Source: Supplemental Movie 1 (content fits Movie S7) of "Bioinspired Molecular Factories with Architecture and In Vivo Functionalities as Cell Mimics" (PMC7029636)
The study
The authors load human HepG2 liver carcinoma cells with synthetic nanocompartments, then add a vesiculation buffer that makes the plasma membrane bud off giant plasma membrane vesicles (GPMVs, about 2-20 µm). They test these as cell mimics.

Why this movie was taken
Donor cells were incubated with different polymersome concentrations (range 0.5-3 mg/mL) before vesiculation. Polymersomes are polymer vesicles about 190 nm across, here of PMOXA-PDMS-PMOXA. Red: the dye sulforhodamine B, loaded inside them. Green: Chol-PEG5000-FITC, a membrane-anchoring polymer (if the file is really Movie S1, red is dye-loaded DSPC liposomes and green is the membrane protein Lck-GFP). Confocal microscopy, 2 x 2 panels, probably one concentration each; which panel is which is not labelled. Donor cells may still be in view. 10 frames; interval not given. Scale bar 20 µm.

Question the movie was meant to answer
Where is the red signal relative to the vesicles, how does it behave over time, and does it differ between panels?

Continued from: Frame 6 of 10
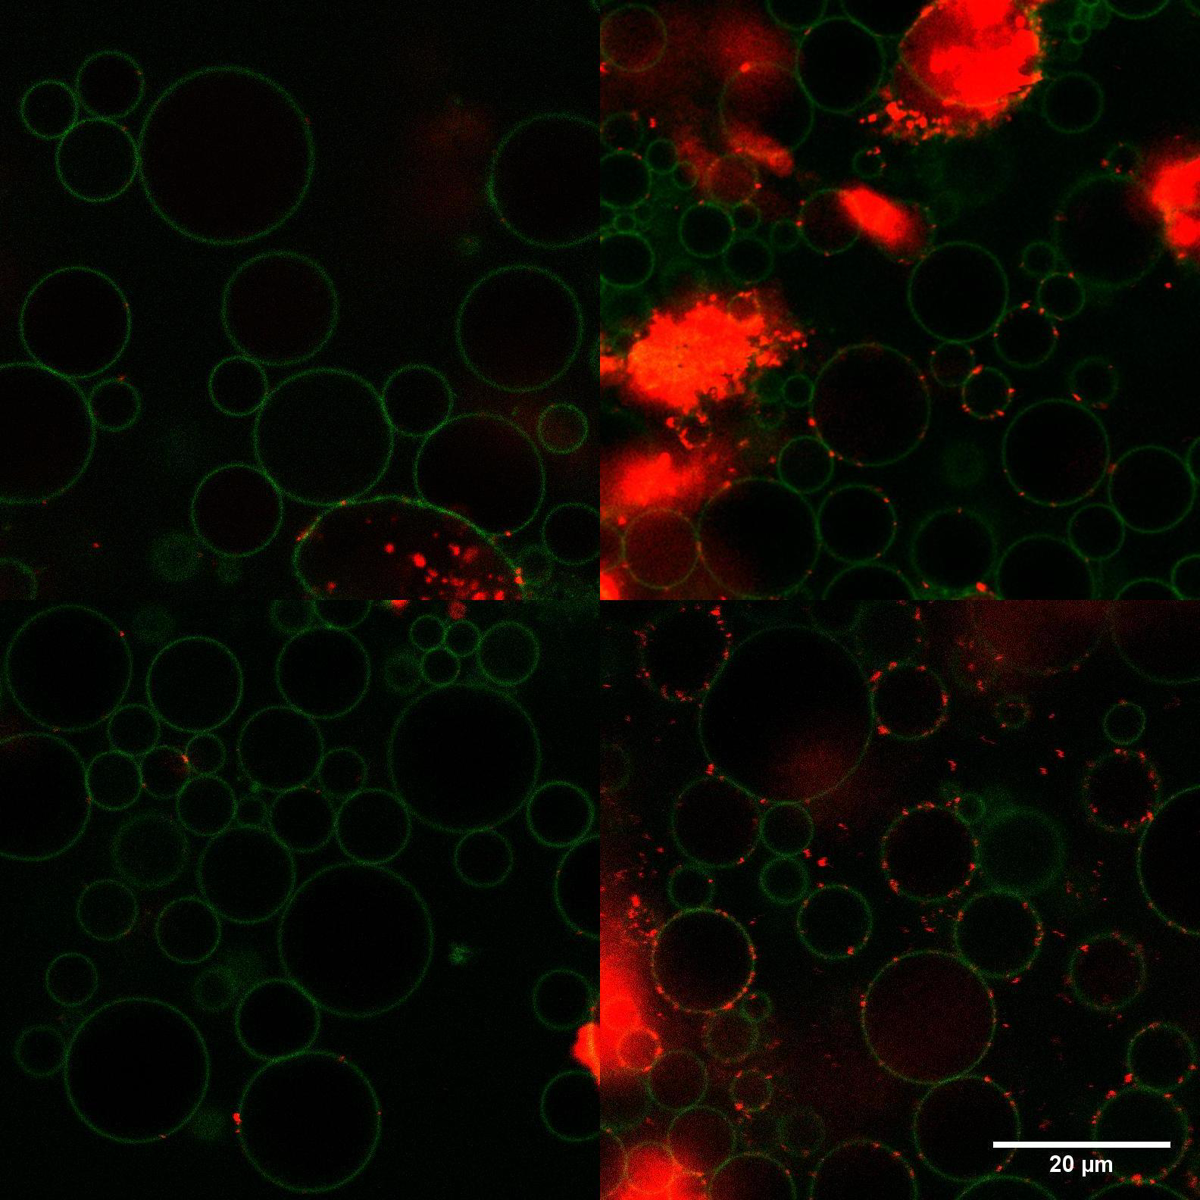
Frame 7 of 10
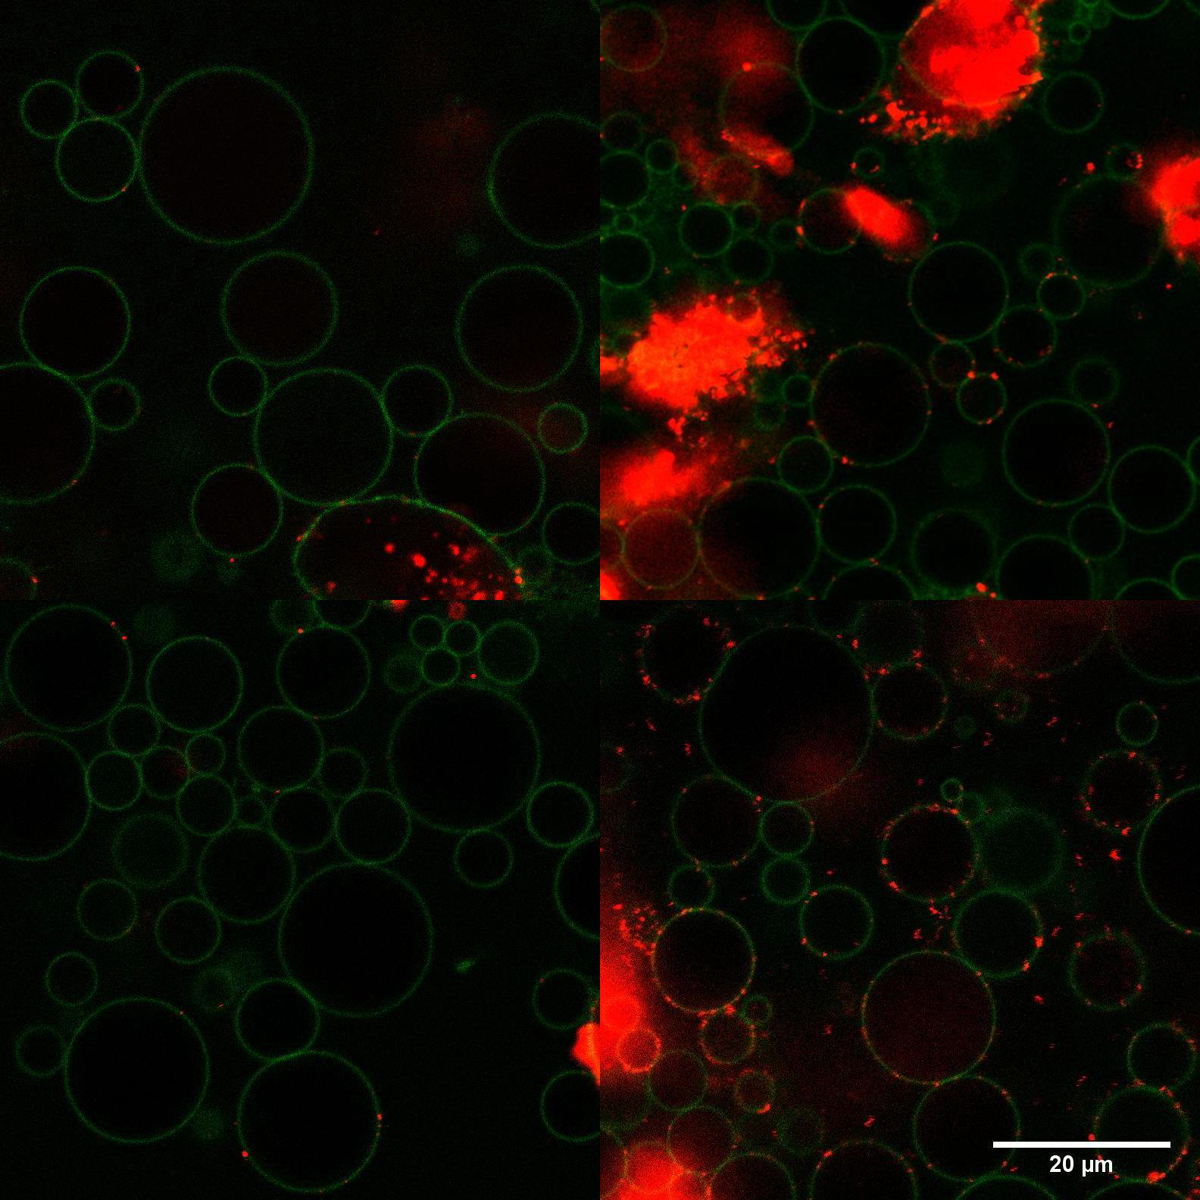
The polymersomes remain in a dynamic, membrane-associated state, with rim positions changing again and no population building up in the lumens. In the densely decorated panel, one vesicle touching the largest one has lost its brightest rim clusters but keeps fainter puncta, while the largest vesicle stays sparse. Clusters therefore come and go while the contrast between vesicles lasts, which fits differences in membrane affinity or in particles acquired at budding better than chance encounters.

In the sparse panels, isolated puncta now lie in the buffer as well as on rims, and a faint punctum sits just beyond a large vesicle's membrane. Free particles are thus present there too and could supply the outer face, although no attachment or release can be followed directly.

A tiny vesicle beside a decorated one is sharp again after blurring in the previous frame, having been distinct in the three frames before that, so it moved through focus and did not bud. Another small vesicle shifts by about a micrometre, consistent with drift in suspension. The hazy vesicles still retain their lumenal dye.

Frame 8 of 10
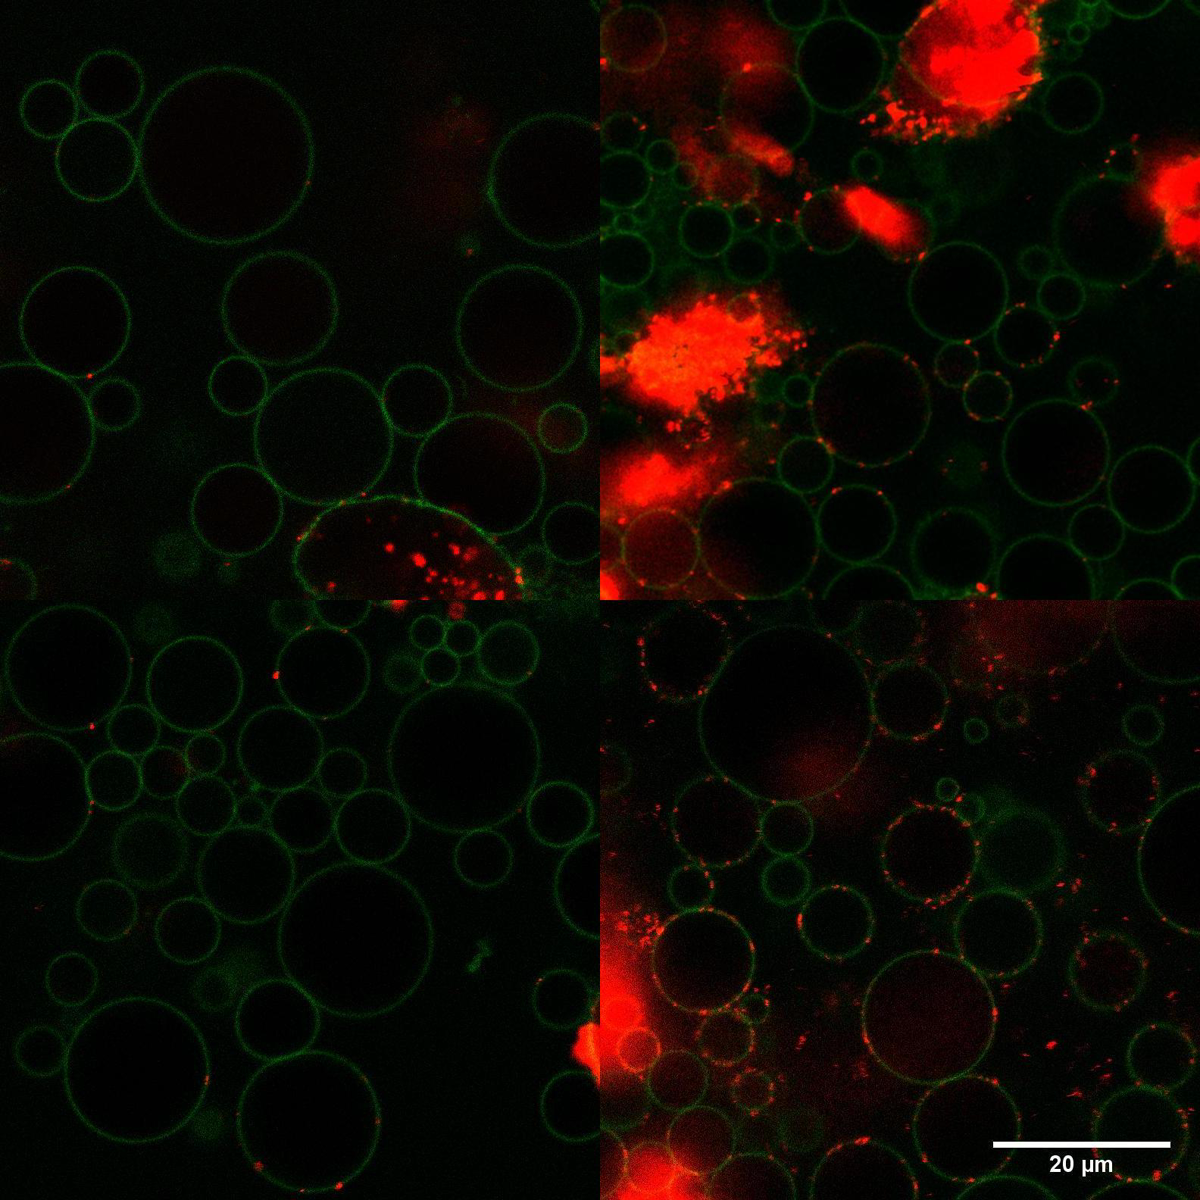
Polymersomes keep changing places on the membranes while the vesicle lumens stay free of a clear particle population. In the densely decorated panel, one vesicle has lost the large clusters from one side of its rim, its neighbour has gained one, and the dye-filled vesicle now carries brighter rim puncta without any change in its haze. Surface particles and lumenal dye therefore vary independently, with no sign that particles at the membrane are emptying into the lumen.

Two small adjoining vesicles remain nearly bare among decorated ones, and the largest stays sparse for its perimeter. Size alone therefore does not explain the difference, leaving membrane composition or what each acquired at budding as likelier causes.

In a sparse panel, a bright punctum lies about 2 µm along a large vesicle's rim from an earlier one, now slightly inside the membrane signal. It could be one particle sliding, but replacement is equally possible, and the offset is too small to show entry. A few small vesicles drift by about a micrometre, without visible budding or fusion.

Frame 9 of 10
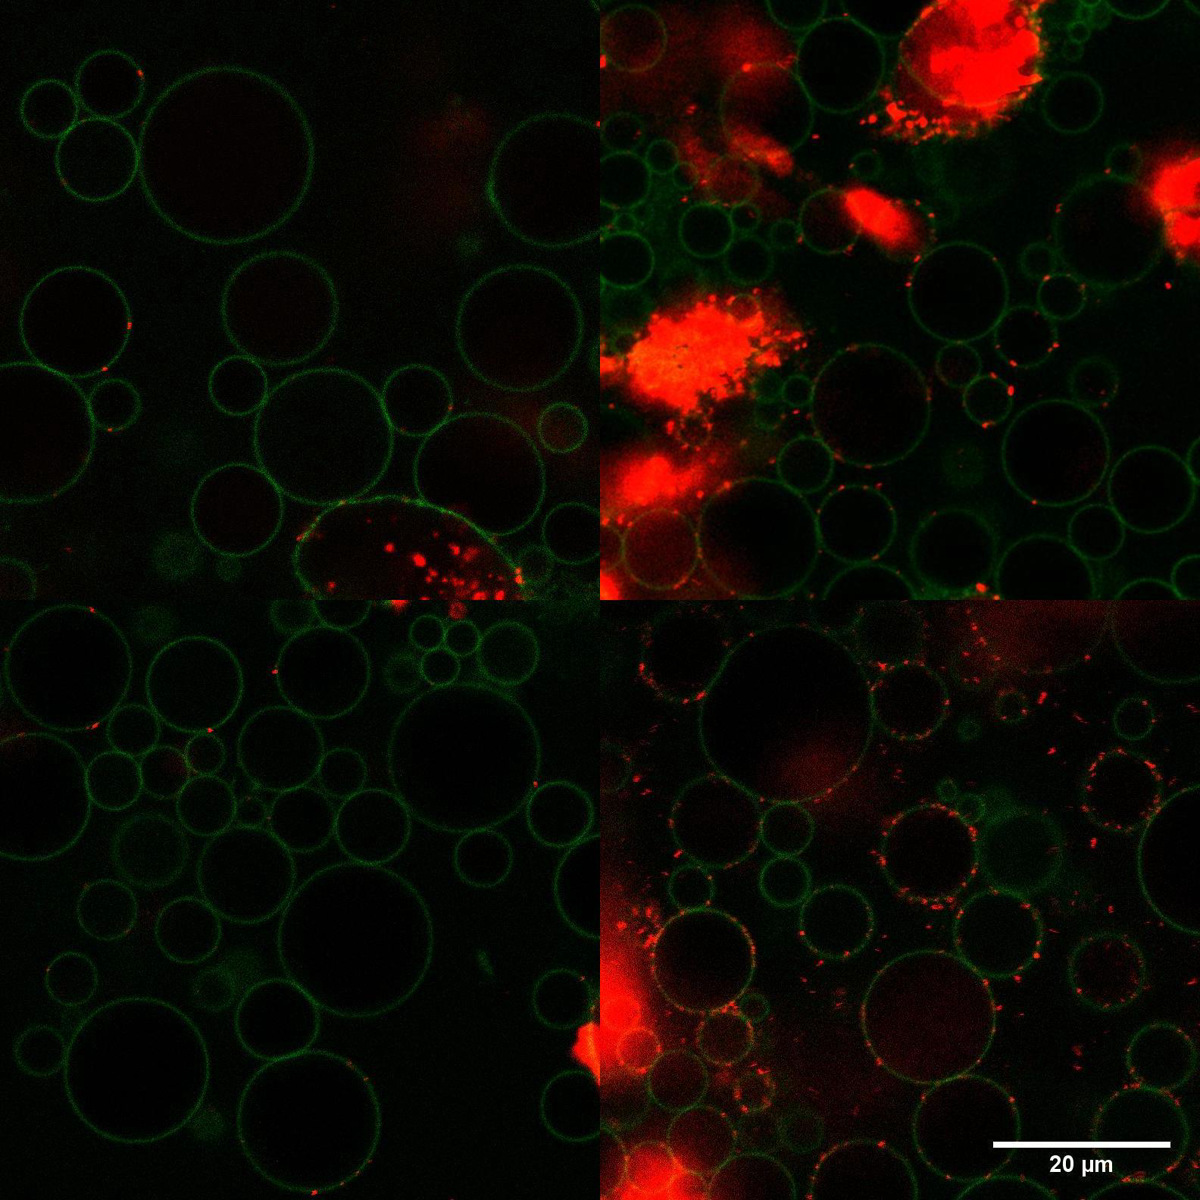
Polymersomes continue to bind, shift or exchange at the vesicle surfaces, and the lumens still gain no clear particle population. In the densely decorated panel, one heavily covered vesicle now has several puncta just beyond its membrane, some in a loose row along the side facing open buffer. This adds modest support for outer-face association, although membrane curving out of focus and Brownian displacement during the scan blur the boundary.

The dye-filled vesicle's brightest rim puncta have dimmed or moved on while its haze and its number of rim puncta hardly change, so that gain was a fluctuation. The largest vesicle now carries about a dozen small puncta, its most so far, some near the out-of-focus glow. It is therefore accessible to particles, but stays sparser than most of its neighbours, as do the two small adjoining vesicles.

In the sparse panels, conspicuous puncta vanish from some rims and appear on others, without approaching the dense panel's coverage. The oval body's larger puncta remain confined.

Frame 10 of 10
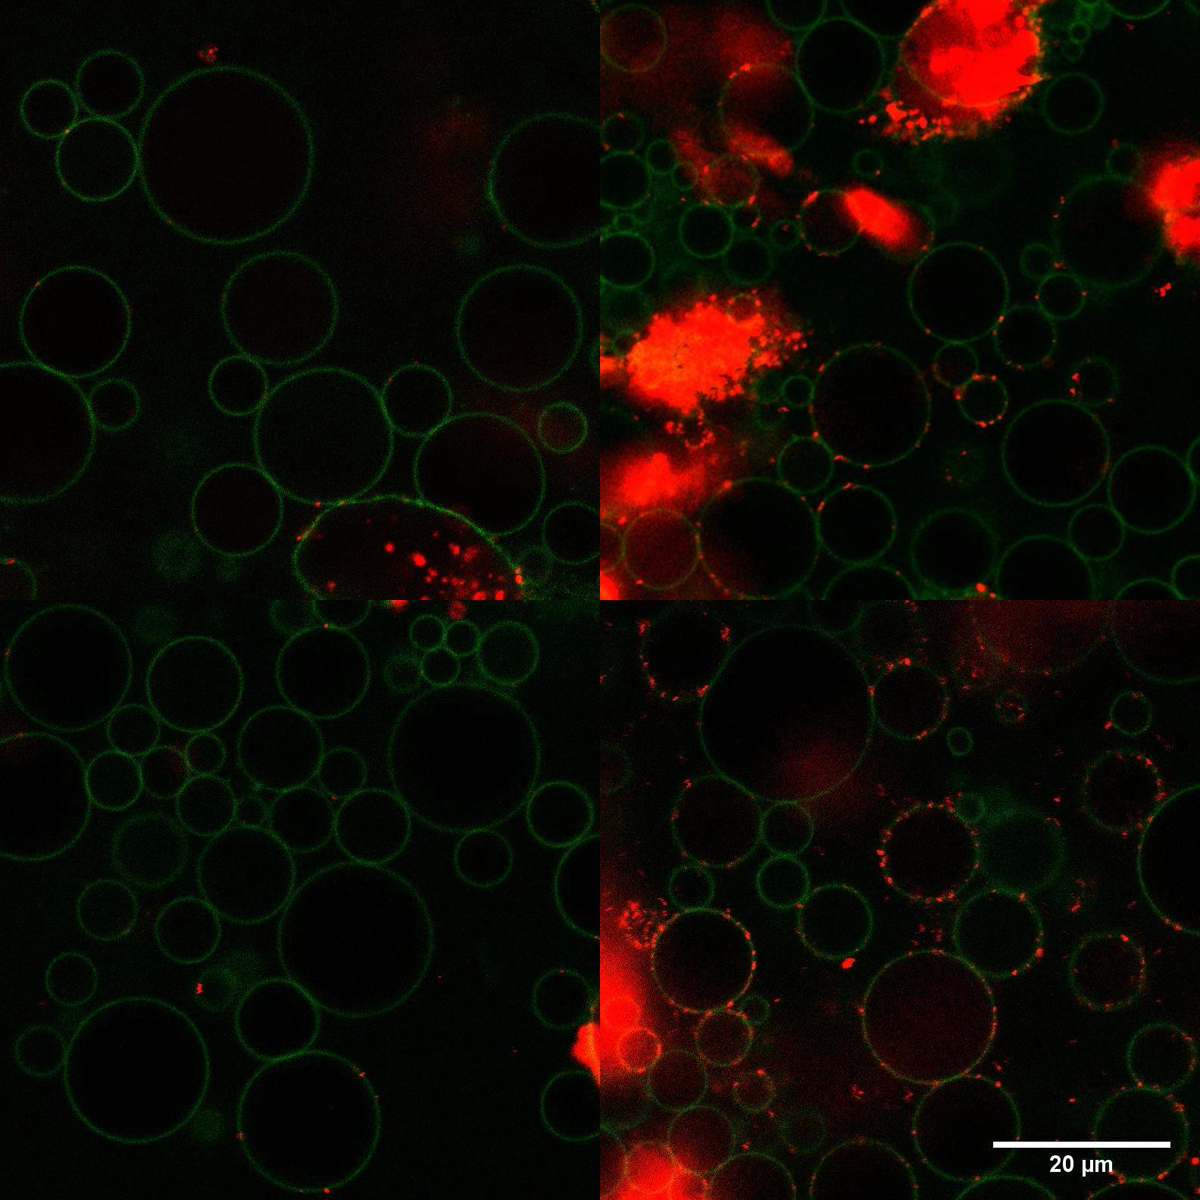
The polymersomes end the movie much as they began, moving on and around the vesicle membranes without populating the lumens. In the densely decorated panel, one heavily covered vesicle now bears about 20 rim puncta, against about a dozen in the first frames. Some form clusters bulging outward, which modestly favours outer-face binding; since its neighbours show no shared rise, this is not general loading. A large bright clump has appeared in the buffer just outside another vesicle, so aggregates also circulate and could supply the rim clusters. The largest vesicle has lost most of the puncta it had gained, and the two small adjoining vesicles remain nearly bare, so the difference between vesicles persists.

In the sparse panels, some rim puncta remain, including on the large vesicle decorated throughout, while its similarly large neighbour is still bare. A jagged cluster in the buffer above another large vesicle was also in focus there in frame 4, so it has probably hovered in and out of focus rather than detached from a membrane. Lumenal dye in the hazy vesicles and the confined puncta in the oval body persist.

Overall, the panels differ mainly in how many particles surround and decorate vesicles. This fits a dose effect, but unlabelled panels and uneven donor-cell debris prevent a firm assignment.

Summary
HepG2 plasma membrane, freed from its cortex, has formed smooth, tense vesicles before frame 1; no vesicle visibly buds, fuses or bursts through frame 10. The frame interval is unknown, so no rates can be given. Most sulforhodamine B stays in intensely loaded donor cells or remnants, probably because endocytosis concentrated the polymersomes there. Smaller numbers sit along vesicle membranes or move through the buffer, where streaks (clear in frame 6) fit Brownian motion during scanning. Rim puncta rearrange almost completely between frames while most vesicles barely move. Sliding in a fluid membrane, exchange with buffer and passage through focus could all contribute. Most gains and losses are fluctuations; only one dense-panel vesicle clearly ends with more rim puncta (about 20, from about 12). Lumens of sharply focused vesicles never gain particles. Several vesicles keep a uniform dye haze, and the oval body, probably a donor cell, keeps its larger puncta confined throughout.

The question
The movie answers partly. Outside the donor material, particulate signal lies mainly at vesicle membranes and in the buffer, not free in lumens (frames 1-10), and it keeps rearranging without general uptake or loss. In sharply focused vesicles the puncta sit on average slightly outside the membrane's centre (about 0.06 µm), and some lie clearly beyond it (frames 6 and 9), which favours outer-face binding for some. In blurred vesicles more lie inside, and one 4-5 µm vesicle beside the donor cells is crowded with puncta across its face in every frame, so some may be enclosed. In the paper's other polymersome movies the particles also hug the membrane, whereas liposomes can be seen throughout a lumen, so rim position alone does not exclude enclosure. Encapsulation is neither shown nor excluded. Panels clearly differ: about 0.24 rim puncta per µm in the densest, 0.12 in the one with most donor material and 0.02 in the other two. A dose effect is plausible, but unlabelled panels and uneven donor debris prevent assignment.

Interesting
1. Vesicles in one suspension differ persistently in decoration. In the dense panel the largest is sparse and two small adjoining ones nearly bare; in a sparse panel a 16 µm vesicle carries 3-8 puncta in every frame while a 17 µm one has none. They may differ in lipids, proteins, Chol-PEG density or cargo acquired at budding; vesicles from a single preparation of RBL-2H3 cells also differ in membrane phase behaviour (PMC4569273). I am confident of the difference, not the cause. Adding polymersomes to preformed vesicles, with a membrane-impermeant quencher of the dye, would separate outer binding from enclosure.

2. One dense-panel vesicle and at least three in a sparse panel retain uniform dye haze, which does not track rim puncta. Their donor cells may have held leaked dye in the cytosol, which would imply polymersome breakdown or leakage. Lumenal dye is likely; its origin is a guess. Z-stacks, photobleaching and free-dye-loaded donor cells would test this.

3. In the oval body, internal puncta and some edge signal stay fixed (frames 1-10), unlike the rim puncta of vesicles. Crowded cytoplasm, an intact cortex or endosomal trapping could explain this; endosomes are not assured, since PMOXA-PDMS-PMOXA polymersomes in HeLa cells no longer co-localised with endosome or lysosome markers after 24 h (PMC5859287). I am sure of the contrast, not the cause. Lysosome and actin markers, fast particle tracking and latrunculin treatment would test it.

